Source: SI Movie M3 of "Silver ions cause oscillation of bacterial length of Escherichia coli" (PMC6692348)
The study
The authors use time-lapse microscopy to follow the shape and length of individual live Escherichia coli bacteria exposed to silver ions (60 µM, from AgNO3), and compare them with untreated bacteria.

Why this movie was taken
It is the negative control, with no silver in the liquid culture or in the pad. The strain is K12 Δhns carrying a plasmid for H-NS fused to mEos3.2, but the movie is phase contrast only, so no fluorescent marker is shown; bacteria appear dark on a grey background. Cells from a growing culture (OD600 about 0.3) were placed on a 1% agarose pad made with growth medium, against a coverslip in a sealed chamber, and filmed at room temperature with a 100X objective and autofocus. Single panel. Images were acquired every 8 s; the 270 frames here appear to be a subset, about 80 s apart. The clock printed at top left runs from 0 to about 358 min (last digit hard to read). Scale bar 10 µm.

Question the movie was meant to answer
How do the length and number of the bacteria behave over time when no silver is present?

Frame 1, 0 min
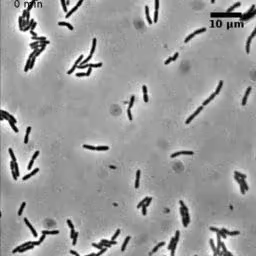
Each rod here is a single *E. coli* cell, its dense cytoplasm giving the dark phase contrast. A growing rod keeps its width nearly constant and lengthens by inserting new peptidoglycan along its side wall, guided by MreB. In *E. coli* generally, once the chromosome has replicated and segregated, FtsZ assembles at midcell and recruits the machinery that builds two new poles, so length rises and then halves at each division. The pad supplies nutrients and holds sisters where they separate, so each founder should become a flat microcolony. These cells lack H-NS from the chromosome but carry an H-NS–mEos3.2 plasmid. Without silver, the movie tests whether this cycle of elongation and division continues under the imaging conditions alone, the baseline for judging silver's effects.

The population looks like an actively cycling, unsynchronised culture. Single rods are roughly 5–6 µm long, several cells are pinched at midcell, and one pair about 8 µm long is nearly or just separated. A chain of about 18 µm carries clear constrictions, so it is probably unseparated sisters rather than one undivided filament. The side-by-side clusters could be recent kin or cells that settled together; one frame cannot show growth rate.

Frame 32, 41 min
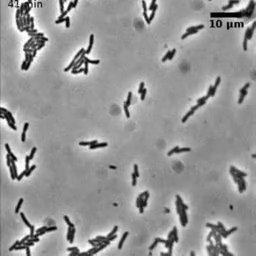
The bacteria keep elongating and dividing on the silver-free pad. In the isolated pair, each sister lengthens from about 4.2 to 5.8 µm in 41 min and the pair's area grows by nearly 40%, so biomass doubles in roughly 90 min, plausible at room temperature. Several longer rods, including the two curved ones of about 7 µm, resolve into two daughters, so cell number rises without filaments forming. The 18 µm chain breaks into staggered short cells, supporting the earlier reading of unseparated sisters.

After separation, sisters slide past each other; the isolated pair is offset by 13 min and overlaps further by 41 min. Their elongation probably pushes the new poles together while friction with the pad resists outward movement, so end-to-end alignment buckles. Adhesion between cell surfaces may then favour side-by-side packing. The clusters thicken as growth fills their gaps.

Timing varies: one small rod stays pinched and undivided, and another hardly lengthens, as expected if cells are unsynchronised, though the latter might be growing poorly.

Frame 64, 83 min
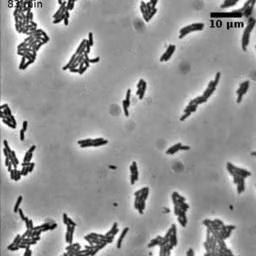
The bacteria complete another round of division, and cell number keeps rising without filaments. In the isolated pair, the sisters slide until they overlap for most of their length by about 62 min, then each divides at about 75–80 min, leaving four cells of roughly 4–5 µm by 83 min. With the first separation already made near time zero, the cycle is at least 75–80 min, and the group's area grows 1.9-fold over the interval from the start, in line with biomass doubling in about 90 min. Length is reset each time while number doubles.

Most of the added biomass now widens the groups. The former 18 µm chain barely extends but thickens into a staggered strip, probably because sliding past a sister meets less resistance than pushing a whole row across the pad. The lower-right cluster fills its gaps, while cells elsewhere rotate and splay under their neighbours' growth.

Some cells lag. The small pinched rod divides after gaining only about 20% in area, so its delay was not a permanent block. A curved rod beside a cluster elongates undivided, gaining nearly 30% in area since the start, so it grows at less than half the usual rate. A tiny rod does not grow and may be dormant, damaged or debris. Such stragglers therefore occur without silver.

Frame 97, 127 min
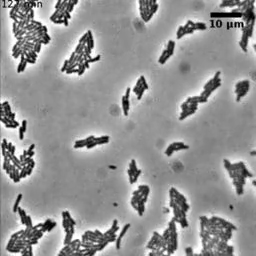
The bacteria go on converting biomass into more short rods, and none forms a filament. The four cells descended from the isolated pair lengthen to roughly 5–6 µm and slide past one another. Their group gains only about 1.5 µm in length while its middle thickens and its area rises by about 40%, so growth continues at the earlier rate; clear further divisions are not yet resolved.

Growth now loads neighbouring cells mechanically. Two small groups bow outward and open gaps between their rods, probably because cells pinned by pad friction buckle as they elongate. The large clusters instead fill their gaps into pavement-like patches, and two lower colonies come into contact. One colony's tip looks very dark where it grows over a stationary out-of-focus smudge already present in the first frame, so that darkness is not good evidence of overlapping cells.

The stragglers differ. The tiny rod is unchanged and the small divided pair barely grows, so that division probably partitioned existing mass. The solitary curved rod beside the lower cluster lengthens from about 7 to 8 µm and kinks near its middle, so it is slow rather than dormant.

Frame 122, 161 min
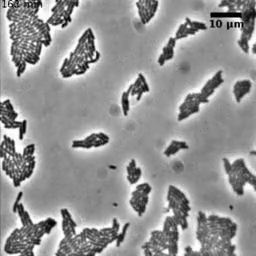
The bacteria continue to elongate and divide into short rods, and mechanics increasingly decides where the new biomass goes. The isolated pair's four descendants divide again, giving about eight rods by roughly 148 min. Their group barely extends, from about 11 to 12 µm, but one half bulges: new sisters fold into chevrons at their division sites and rods bow around a small gap. Pole-to-pole compression against pad friction probably causes this buckling. Elsewhere, the small bowed group's hollow and gaps in the larger colonies fill with cells.

A rod projecting from the wedge-shaped colony bends steadily into a hook, probably because neighbours push one part while the pad holds the rest. It shows that the growing wall can deform without visible lysis.

Spreading also joins lineages: several neighbouring groups now touch, so a patch no longer represents one founder. The solitary curved rod now appears as two staggered daughters, confirming that it was slow, not blocked; the kink at 127 min was probably its division site. The tiny rod still does not grow. Resolvable cells show no filamentation, although individual lengths are becoming hard to measure inside packed colonies.

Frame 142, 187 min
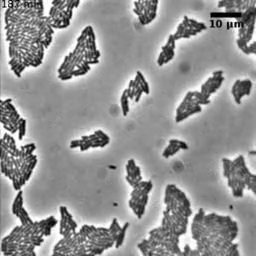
The bacteria keep growing and dividing as short rods, and in several places division now relieves the bending that growth had built up. The hooked rod on the wedge-shaped colony curls almost into a loop by about 165 min. At about 168 min, between two images 80 s apart, the loop collapses into short, nearly straight rods meeting at an angle. It probably divided near the bend, freeing the daughters to spring straight. So fast a change cannot be growth, which suggests that much of the curvature was elastic; slipping free of the pad could also contribute. In other experiments growing *E. coli* bent by flow recovered only partly, their bend being part elastic and part permanent (PMC3879274).

Descendants of the isolated pair likewise lose their bowed gap and become a staggered, thicker stack, while the group lengthens only from about 12 to 12.5 µm. Shorter daughters can slide into spaces that longer, pinned rods held open.

Lineages continue to join: two small central groups touch, and the fan-shaped colony fuses broadly with its lower neighbour. The tiny rod remains unchanged, and no resolvable cell is filamentous.

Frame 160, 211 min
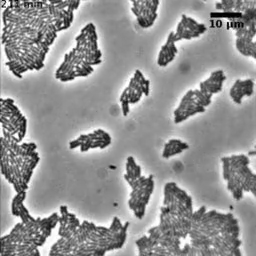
The bacteria keep elongating and dividing as short rods, but more of the new biomass now closes gaps within and between lineages. The two large lower colonies meet by about 191 min and fuse broadly by 199 min, enclosing a cell-free hole that shrinks as their inner margins advance. The upper-left colony merges with its neighbour, and the two left-edge colonies join around a small void.

Smaller groups also fill in: cells bridge the hollow in the central bowed group, and the slit at the wedge colony's base narrows. Descendants of the isolated pair extend only from about 12.5 to 13 µm while their stack thickens. Growth is probably taking the paths where cells meet least resistance.

The dark spots at colony margins are not yet evidence of crowding: the one in an indentation of the fan-shaped colony is a speck present since the start and now overgrown, and the dark tip of the upper-middle colony lies over a fixed out-of-focus smudge. Only a slightly darker seam in the upper-left colony might be cells starting to tilt. The tiny rod stays inert, and no resolvable cell is filamentous.

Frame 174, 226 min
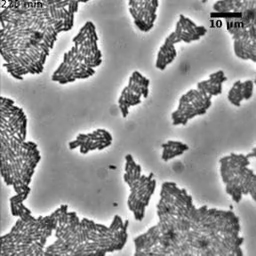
The bacteria keep elongating and dividing as short rods, and crowding is probably now pushing some of them out of the single layer. In the fused lower colony the cell-free hole narrows steadily, by about 1 µm² per minute, until about 220 min, then loses more than half of what remains within 80 s and is closed by about 224 min. That final step is about three times faster than the filling before it, so compressed cells probably rotated or slid inward together.

The patch inside the upper-left colony enlarges and darkens from about 223 min, and by about 230 min dark patches lie on both sides of the closed hole, though slight refocusing then blurs their exact onset. They sit inside colonies and grow, which favours a second layer. In other *E. coli* colonies under agarose, radial compression and friction drive such escape, including where colliding colonies meet (PMC4208374).

Elsewhere, cells fill the void between the left-edge colonies and bridge the channel to their south, leaving a smaller hole. The curved strand linking those colonies becomes a zigzag of short, straight rods, suggesting that division and buckling relieved its bending. The tiny rod remains inert, and no resolvable cell is filamentous.

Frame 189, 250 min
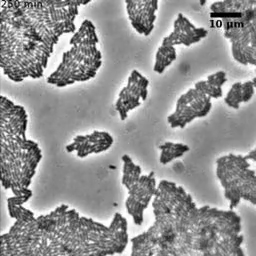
The bacteria keep elongating and dividing as short rods, and as the last in-plane gaps close, more of them are probably being pushed into a second layer. In the lower-left colony, the void shrinks gradually, remains clear at about 239 min, and is nearly closed by 250 min. No distinct dark patch follows there yet; the faint shade beside it partly overlies a fixed out-of-focus smudge. The upper-left colony's patch branches outward and another lies nearer its edge, as expected if escaped cells keep growing between their neighbours and the pad. The dark spot in a central group is not an escaped cell but probably a small particle that lay beside the founders at the start and has been overgrown.

Between colonies, growth still finds lateral room: the lower-middle colony touches its large neighbour by about 247 min, and the wedge nearly reaches the upper-left colony. The zigzag strand thickens into parallel rods.

Resolvable edge rods look about 3–4 µm long, shorter than early on. Falling resources need not explain this, because the small group left of centre still doubles its area in about 85 min, as fast as at the start. The tiny rod remains inert; no filament is resolved.

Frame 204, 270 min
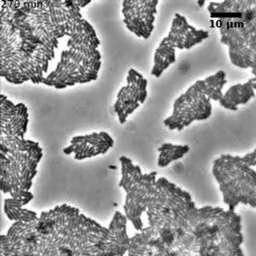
The bacteria keep elongating and dividing as short rods, and margins converging from both sides now link most of the large colonies. The upper-left colony and the wedge first touch near their upper ends, where a rod bridges the gap by about 253 min. Their lower tips join at about 265 min, sealing a cell-free pocket that narrows but does not close, and by about 267 min the slit above the upper contact has zipped shut. The lower-left colony touches its large neighbour by about 261 min, while the lower-middle colony fuses broadly with that neighbour around another hole.

The wedge's outer flank hardly advances, so much of its growth is probably going inward into the gap or into denser packing.

Dark patches enlarge in the large colonies, become distinct in the lower-left colony from about 259 min, shortly after its void closed, and appear at the left edge, as expected if more cells are escaping into a second layer. The small group left of centre still expands, from about 15 to 16 µm long while also thickening, so any nutrient limitation has not stopped growth. The tiny rod remains inert, and no filament is resolved.

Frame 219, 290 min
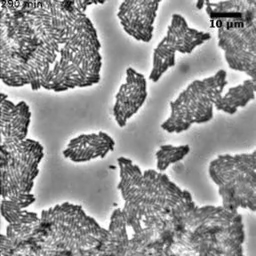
The bacteria keep elongating and dividing, and the pocket sealed between the upper-left colony and the wedge now fills from both sides. It shortens from about 14 to 8 µm and narrows to a slit, losing roughly three-quarters of its area. Rods fan across its lower end by about 287 min, leaving small gaps between them, so cells are probably rotating and sliding into the free space as well as lengthening. Nearby, a few parallel rods are pushed outward by roughly 1 µm, showing that the outer boundary also yields.

Elsewhere, the narrow lobe of the lower-middle colony closes its inlet, leaving two shrinking holes, and the right-hand colony broadens its contact with the fused colony below. The small group left of centre lengthens only slightly, to between 16 and 17 µm, but cells fill its notch and it becomes an oval.

The central group's dark spot becomes less conspicuous but stays where a particle lay beside the founders, so it does not report a cell leaving the layer. The tiny rod remains inert; no filament is resolved.

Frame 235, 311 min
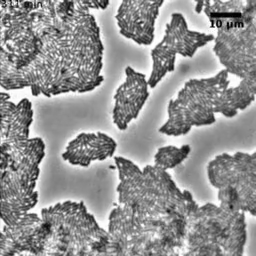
The bacteria keep elongating and dividing as short rods, closing the last large in-plane gaps while distinct lineages meet. In the upper-left colony, cells fill the sealed pocket by about 297–301 min. A dark spot then appears near the site, repeating the earlier sequence of closure followed by probable second-layer escape. Cells close the lower-middle holes one after the other, the second by roughly 305 min.

The elongated right-hand colony fuses broadly with its small neighbour, and its upper tip reaches the upper-right colony by about 307–311 min, enclosing a new cell-free triangle. A faint rounded patch also emerges inside this colony, perhaps the start of overlap. The small group below it joins the large lower colony, and the branched and central groups touch at their tips.

The older upper-left patch broadens and rods become visible within it, suggesting that cells there are lying flatter as the overlap spreads. The tiny rod remains inert; no filament is resolved.

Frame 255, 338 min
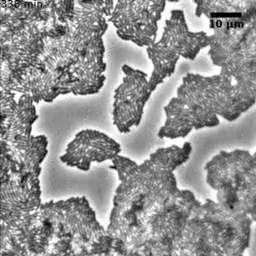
The bacteria keep growing, and the large colonies now appear to put much of their new biomass into overlap rather than outward spread. In the upper-left colony, the dark spot that arose where the pocket closed grows into a branched patch of crossing rods. The older patch loses its distinct rim as disordered texture spreads around it, while the colony's free margins advance only about 1 µm. The small group left of centre meanwhile lengthens from about 17 to 19 µm and bulges into a dome. A general growth arrest therefore seems unlikely, although cells deep in crowded colonies may be slowing. Dark patches also expand in the large lower colony.

Lineages keep joining: the branched group reaches the upper-middle colony by about 329 min and broadens its contact with the central group. The upper-left colony meets the left-edge colony, and cells reduce the right-hand triangle to a small hole. The lower colony's tip reaches both the small group and the inert tiny rod by 338 min. No filament is resolved.

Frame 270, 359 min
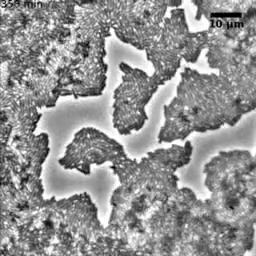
The bacteria keep growing to the end, with biomass going increasingly into overlap as well as the last in-plane gaps. In the right-hand colony, dark patches appear by about 351 min in its left lobe, several micrometres from a free margin and beside a small gap that stays open. Second-layer escape therefore probably needs only local compression held by pad friction, not full enclosure. In the upper-left colony, disordered texture spreads nearly to the lower margin.

Lineages also fuse. The upper-left and upper-middle colonies join by about 341 min, cells close the left-edge pocket and right-hand triangle, and the upper-middle and branched groups mostly close their slit. The small group left of centre joins the lower colony broadly, its rods curving into a partial whorl. The inert tiny rod is still visible as a dark stub at the lower colony's margin, where neighbours have grown up against it; it has neither grown nor divided.

Resolvable cells remain short, although dark strands along one margin could be aligned rods or longer cells. Without silver, number rises through repeated division without evident filamentation, but crowding now prevents reliable counts.

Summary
Each *E. coli* rod lengthens at nearly constant width and then splits into two short sisters, so biomass rises while cell length is repeatedly reset. Early on, the isolated pair's sisters lengthened from about 4.2 to 5.8 µm by 41 min, divided into four cells at about 75–80 min and into about eight by 148 min. Their group's area doubled roughly every 80–95 min, without slowing, until at least 250 min. Sisters slid alongside each other, so founders became thickening microcolonies rather than long chains. From about 127 min, crowded rods bowed and rotated, probably because pad friction resisted their growth; division and sliding then relieved much of the bending. Colonies fused from about 191 min, closing voids at roughly 222, 250 and 300 min. Dark patches arose inside large colonies from about 223–230 min and spread through them by 338–359 min, probably because compressed cells entered a second layer. Smaller groups kept expanding in the plane to the end, so general growth arrest is unlikely.

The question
Without silver, length cycles within a bounded range and number keeps rising. Resolvable rods were about 4–8 µm long early and perhaps 3–4 µm at colony edges by 250 min, with no evident filamentation. Over the first 160 min the area covered by cells doubled about every 100 min, a little slower than the best-growing group because some cells lagged. Frames at 0, 41 and 83 min show elongation, division and doubling most directly; those at 127, 230 and 290 min show lineages expanding as short rods. The movie answers clearly in direction but only partly in numbers: packing hides many individual lengths after about 160 min, and overlap prevents reliable counts at the end. Dark strands along one late margin could be longer cells. Silver's effect itself needs the treated movies.

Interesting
1. Patches of probable second-layer growth often followed void closure, yet also arose near a free margin at about 351 min, so local compression may be enough. In other *E. coli* colonies under agarose, confocal imaging showed escape driven by compression and friction, including where colonies collide (PMC4208374). Not every dark spot counts: two were probably particles present from the start and overgrown, and some dark tips lay over fixed out-of-focus smudges. I am fairly confident of overlap, less of its trigger. Confocal stacks of labelled cells on pads of different stiffness would test both.

2. One tiny rod showed no growth in 359 min, even after neighbours reached it, and a few other cells grew at less than half the usual rate. This could be dormancy, damage or, for the tiny object, debris. I am sure of the inactivity, unsure why. Membrane-potential and viability dyes, then recovery in fresh medium, would distinguish these.

3. A hooked rod curled by about 165 min, then gave way to short, nearly straight rods within 80 s at about 168 min. Division may have released elastic wall bending; I am moderately confident, because growth cannot act so fast. Growing cells bent by flow keep part of their curvature (PMC3879274), so bending cells in microchannels, with division blocked or allowed, would separate elastic recoil from lasting wall remodelling.

